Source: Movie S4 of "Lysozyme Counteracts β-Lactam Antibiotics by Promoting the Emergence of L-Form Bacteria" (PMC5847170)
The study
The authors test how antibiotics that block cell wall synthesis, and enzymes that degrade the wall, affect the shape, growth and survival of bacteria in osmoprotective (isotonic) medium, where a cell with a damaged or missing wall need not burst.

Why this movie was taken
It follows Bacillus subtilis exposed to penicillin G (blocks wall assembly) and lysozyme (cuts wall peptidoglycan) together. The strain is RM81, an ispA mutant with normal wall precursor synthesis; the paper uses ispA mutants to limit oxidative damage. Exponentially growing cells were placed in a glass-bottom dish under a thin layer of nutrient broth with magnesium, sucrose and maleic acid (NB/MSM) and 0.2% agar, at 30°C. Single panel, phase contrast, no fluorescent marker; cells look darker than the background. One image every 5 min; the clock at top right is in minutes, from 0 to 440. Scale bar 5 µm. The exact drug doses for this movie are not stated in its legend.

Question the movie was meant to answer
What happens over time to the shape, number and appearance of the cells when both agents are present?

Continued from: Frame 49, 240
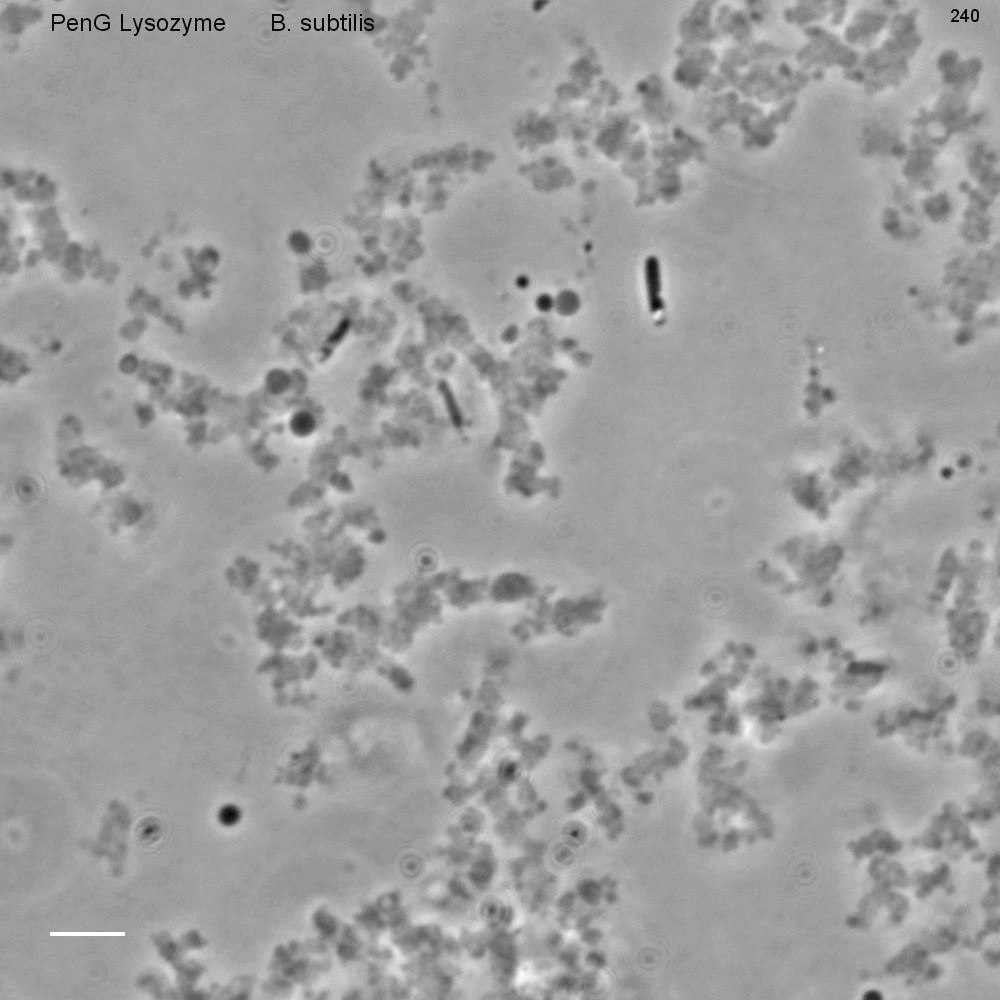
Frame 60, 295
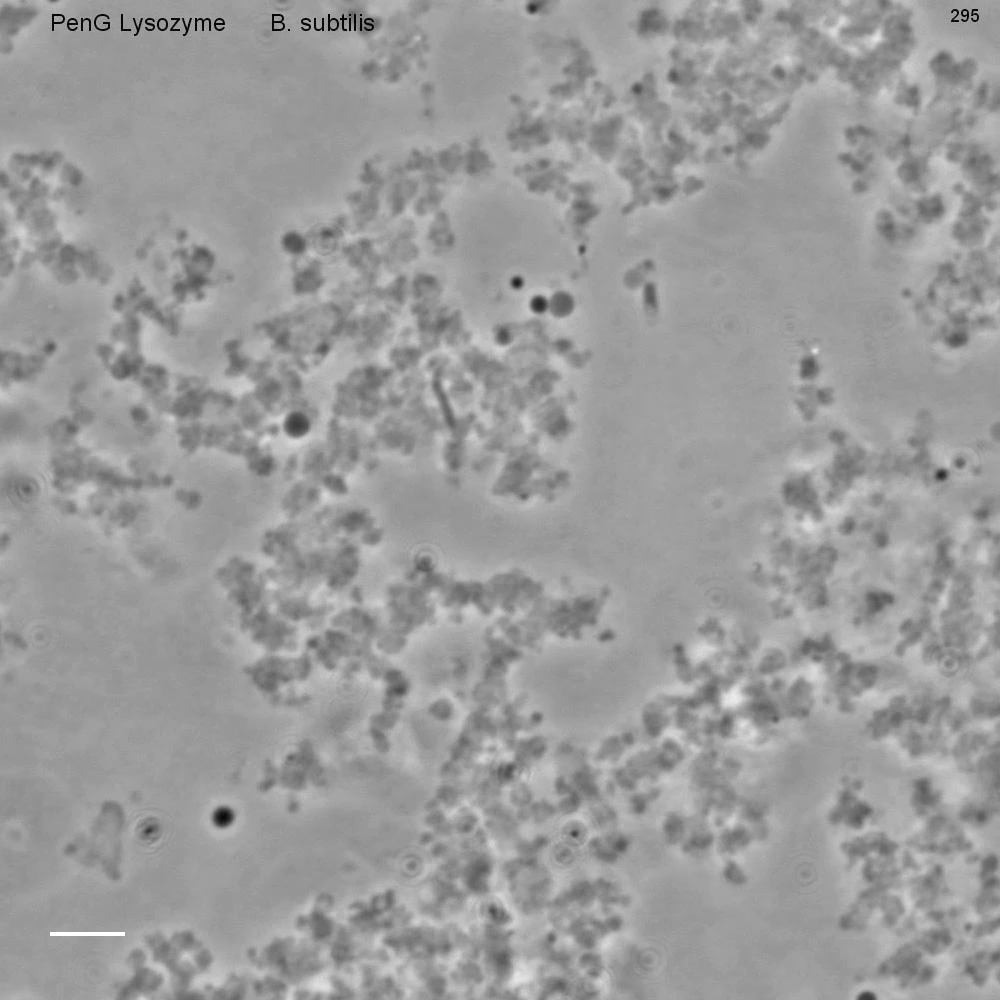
Condensed rods can still push cytoplasm through their wall, but the clearest release ends in failure rather than L-form growth. The isolated rod puts out a round side bud just short of one pole by clock 250, as the bright gap at its other pole disappears. The bud swells into a sphere about 1.3 µm across by 260, so the cell still had an intact membrane and probably some internal pressure. Between 265 and 270 the rod abruptly fades although the sphere hardly enlarges, so much of its cytoplasm was probably lost. Between 285 and 290 the sphere itself pales in one step without swelling, as if its membrane had become leaky; it stays round, and a shrinking dark remnant lies in the old wall.

The rod inside the central arc releases more slowly, with a grey body growing at its lower pole from about 270 while the rod pales. The uneven rod fades between 275 and 285, and crowded neighbours hide whether it escaped or lysed.

The large oval protoplast keeps enlarging until 270, reaching about twice its projected area at 140, then pales and breaks into lobes between 270 and 280. Sustained enlargement before breakup supports delayed growth over simple swelling. Clusters keep thickening and merging, while several isolated dark spheres remain inert.

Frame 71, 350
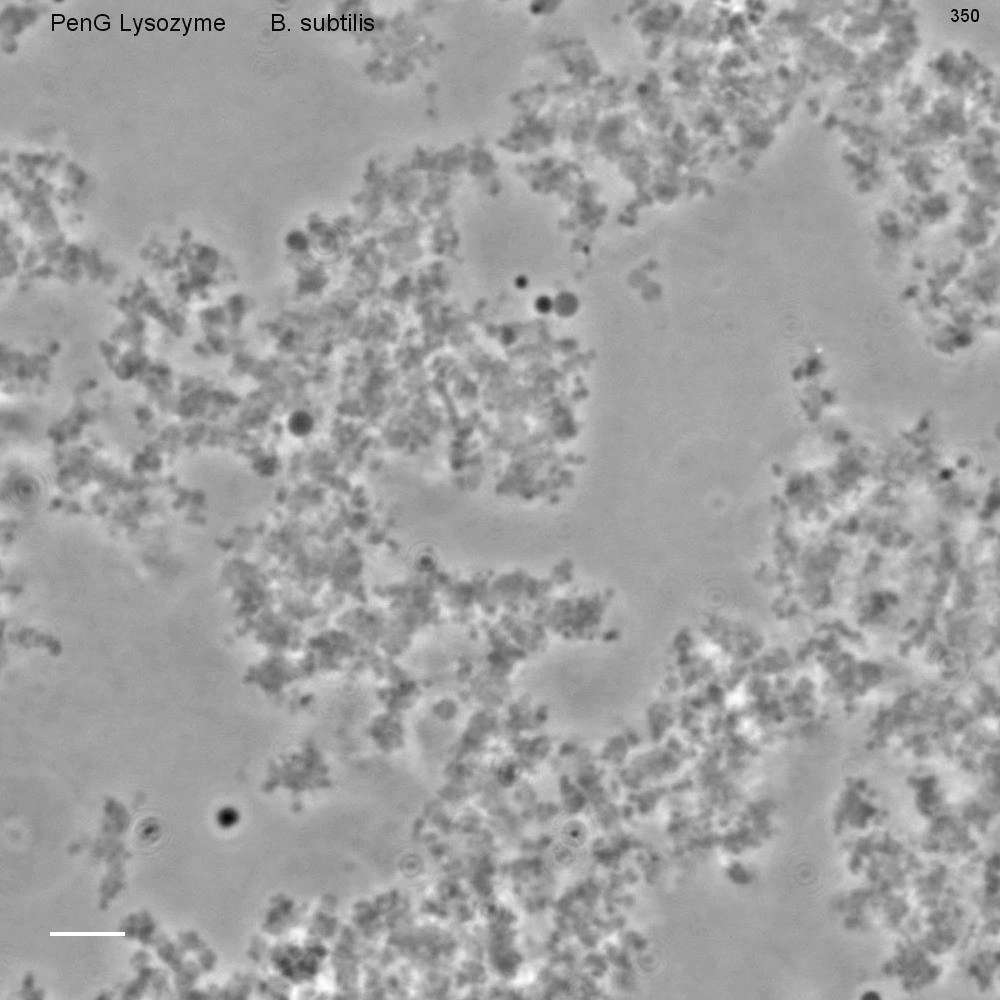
Local patches of L-forms condense abruptly, and at least one recovers. Between clock 295 and 300, lobes in the upper right corner and in the cluster below the lower-left dense sphere darken and contract within the same 5-min step, at nearly opposite corners of the field. The upper-right lobes are darkest around 305 and grey again by about 325, as expected if cells lose water and then rehydrate, although a passing change in the thin agar film could exaggerate it. The lower patch instead becomes a compact group of small dark units.

Elsewhere growth continues: the area covered by clusters rises by roughly a fifth from 295 to 350, nearly as fast as before, partly by filling gaps, although overlap in depth hides the true biomass. Lobes become smaller and more numerous. The broad pale body at the lower left holds its outline until about 335, then becomes notched and sends a beaded extension nearly 3 µm from its lower end by 350. No donor rod lies beside it, so surplus membrane probably drives this, but the beads are not visibly separated.

The isolated rod's remnant pales by about 310 and leaves its sleeve as a grey rounded body by 340, beside a ghost-like sphere that stays unchanged. The rod inside the central arc keeps fading as lobes accumulate at its lower pole. Several dense spheres still neither grow nor divide.

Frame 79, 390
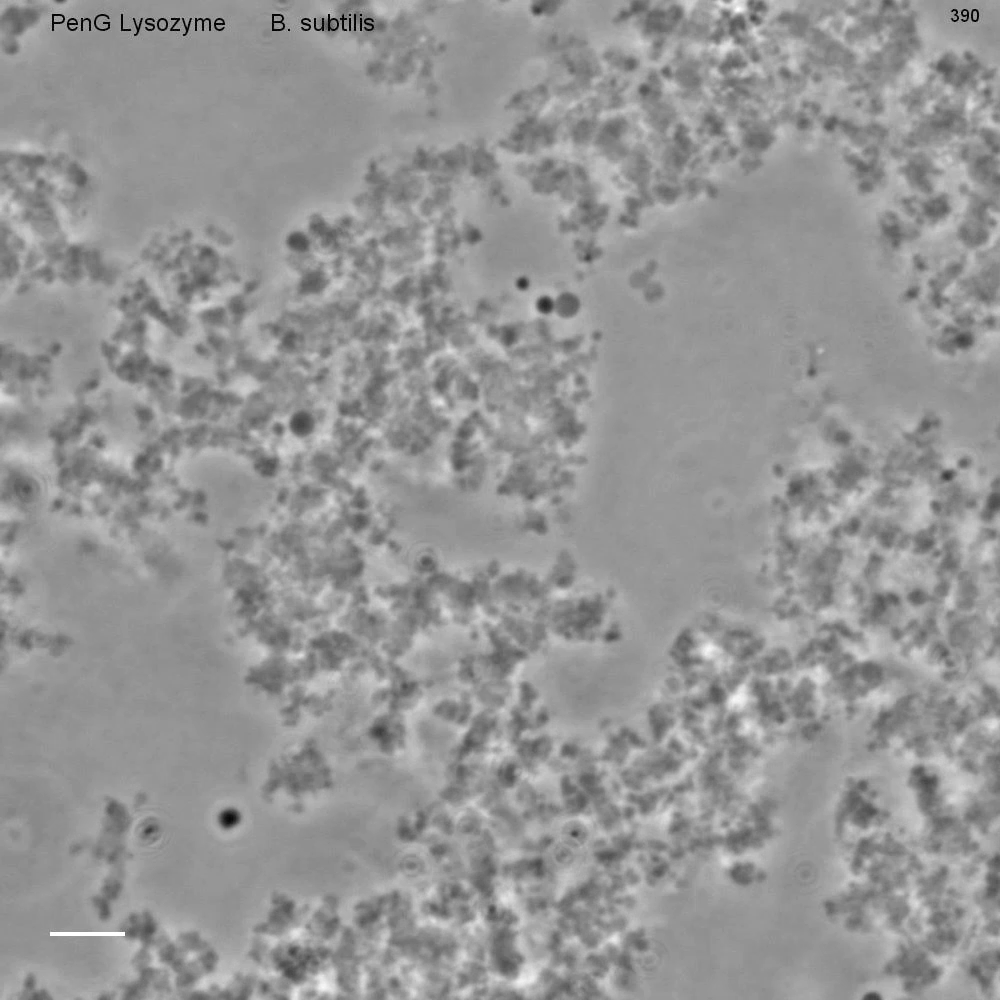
The L-form population spreads more slowly, at roughly half its earlier pace, while local growth and division-like remodelling continue. Most cluster outlines move little over these 40 min, but lobes push out from some margins, including beneath the central cluster. Small units keep remodelling: the single round body in a gap among the lower clusters becomes elongated and lobed, probably from surplus membrane. Depletion of nutrients in the thin medium probably slows expansion, although crowding or accumulating wall-free cell damage could contribute.

Loss now occurs too. A small lobed group in the open medium above the right-hand cluster largely vanishes within one 5-min step, between clock 355 and 360, leaving faint remnants and one small dense body. Sudden lysis fits, since these cells have only a membrane for protection; several lobes fail together, so they may have shared cytoplasm or met the same local insult. The old sleeve and a bright speck beside them stay in place, which makes drift unlikely.

The rod inside the central arc is no longer distinguishable, consistent with emptying. The isolated dense spheres, and the paler one touching its dense neighbour, remain essentially unchanged, so even prolonged survival as a sphere does not ensure proliferation.

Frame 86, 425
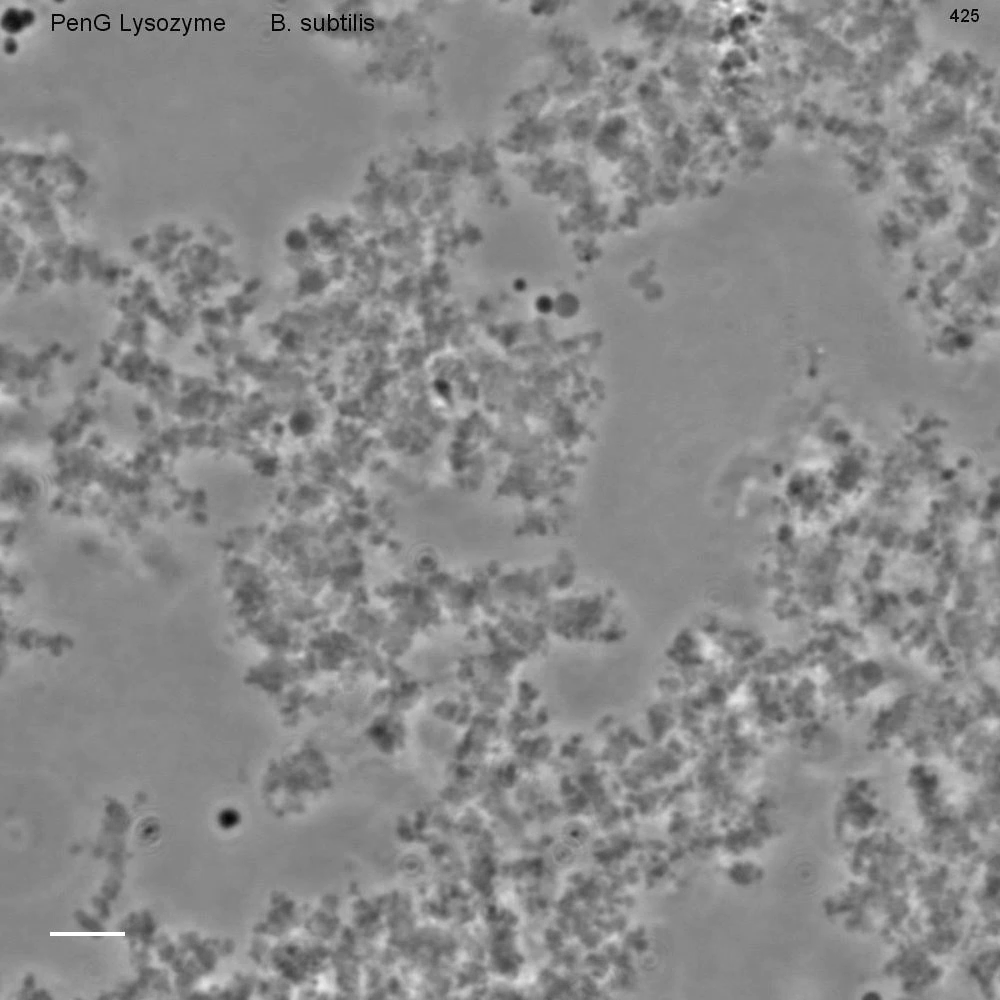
Local patches of L-forms again change state abruptly while the rest of the population expands only slowly. The group in the upper left corner turns from grey lobes into compact, very dark rounded bodies between clock 395 and 400. A dense body stands out in the central cluster by 405, dark bodies multiply gradually at the bright patch on the upper edge, and part of the right-hand cluster darkens by 420–425. These cells have probably lost water and condensed their cytoplasm, perhaps after energy or membrane failure. The scattered timing argues against one field-wide osmotic shock, but local lifting or drying of the thin agar could also raise contrast. A pale plume beside the right-hand cluster might be released material or a disturbed film. Condensation need not mean death, since the upper-right patch that darkened around 300 returned to grey within about 25 min.

Growth persists weakly: the lobed string at the lower left adds lobes at its lower end, and the bud beneath the central cluster becomes a short row. Most margins and the isolated dense spheres remain unchanged, supporting nutrient limitation or crowding.

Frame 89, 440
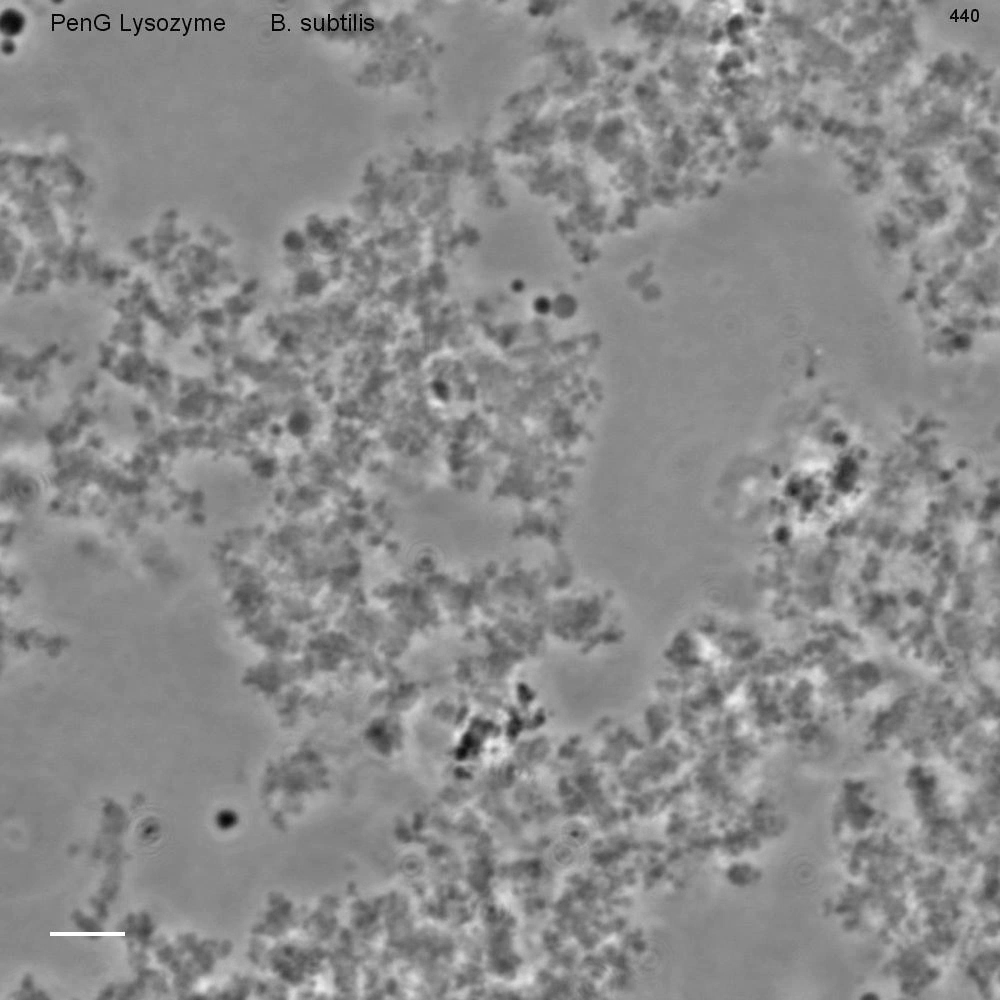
Another patch of L-forms has condensed abruptly, now on the upper side of the lower cluster, just below the central arc. Between clock 425 and 430 its grey lobes become small, very dark bodies in roughly the same places, with widened bright gaps, and they stay that way to 440. Shrinkage in place fits water loss rather than lysis, which should leave cells paler. Because neighbours change together within one 5-min step, a shared local cause such as drying or lifting of the agar now seems likelier than independent membrane failure, though lifting could also exaggerate contrast. The right-hand patch darkens further, whereas the dense body in the central cluster looks rounder and slightly paler, perhaps partly rehydrating.

In the upper left corner, the large condensed body and its attached lobe become one round, still very dark sphere between 435 and 440. The lobe was therefore probably still joined to it, or its membrane fused with it; either way the membrane remained fluid enough to round up and hold dense contents, so some lobes that look like separate daughters may not be.

Elsewhere, margins, the lower-left string and the isolated spheres barely change. Over the whole movie, wall loss turned a rod population into a mass of proliferating L-forms, alongside lysed cells and spheres that never visibly grew: penicillin and lysozyme together abolished rod shape without stopping growth.

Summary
*B. subtilis* keeps its rod shape because a cross-linked wall contains turgor. Lysozyme cuts that wall while penicillin G hinders its repair, and sucrose lets many exposed membranes survive. At clock 0 nearly all cells are rods. Between about 5 and 130, cells breach one by one: cytoplasm rounds into dense spheres or leaves as pale lobed bodies, emptied sleeves remain, and some cells lyse. From about 70, and convincingly by 130–185, wall-free cells enlarge and add lobes far from donor rods, as growing L-forms do. Surplus membrane probably drives this shape change and scission; in other work, L-forms divide by excess surface area without FtsZ-based machinery [PMC4510147, PMC7434903], but the movie shows no molecules. By 240 clusters meet, and by 350 they are dense masses of smaller units. Late rods still release cytoplasm around 250–340, though the best-seen protoplast fades instead of growing. Expansion slows to about half its pace after about 350, probably from nutrient limitation or crowding. Local patches condense at 300 and again at 395–435, and one early patch recovers. Some spheres never visibly grow.

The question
With both agents present, rods are lost and the surviving cells become spheres, then irregular, pale, lobed L-forms that greatly increase in biomass. The change from rods (0) through mixed spheres and lobes (70) to spreading clusters (185) and broad masses (350–440) shows this clearly. The answer on number is partial. One protoplast doubles its projected area between 140 and 270 and then breaks into lobes, and the lower-left body grows a beaded extension around 340–350, which suggests division; but overlap and unresolved tethers prevent counting, and a lobed body in the upper left corner becomes a single sphere at 440. Appearance is mixed, since dense spheres, lysed cells and condensed patches coexist with growing L-forms. Without single-agent controls, this movie cannot show what each agent contributes or whether lysozyme helps cells survive penicillin.

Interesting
First, several dense spheres stay unchanged for hours beside proliferating L-forms; the lower-left one keeps its size and density from 70 to 440. They may be dead, dormant or short of excess membrane. The persistence is certain, its cause is not. Membrane-potential and viability dyes, followed by transfer to fresh medium, would separate these options.

Second, escape from the wall is not the same as becoming an L-form. The isolated rod condenses abruptly at 145–150 and buds out a protoplast at 250–260; the rod fades by 270, and the sphere pales in one step at 285–290 and never grows, whereas earlier escapes commonly became lobed and spread. Late escapes may come from cells already injured or starved. I am confident of the sequence, less so of the cause, because it is one cell. Membrane-potential and cytoplasmic reporters, comparing early with late escapes in microfluidics, would test it.

Third, neighbouring cells condense together within 5 min, repeatedly: two rods at 145–150, two distant patches at 295–300, and several sites at 395–435. The upper-right patch is grey again by about 325, so at least some condensation is reversible. Local drying or lifting of the agar seems likeliest, but shared energy failure or a damage signal is possible. Confidence in the cause is low; repeating it under constant flow, with an osmotic or membrane-potential reporter, would help.

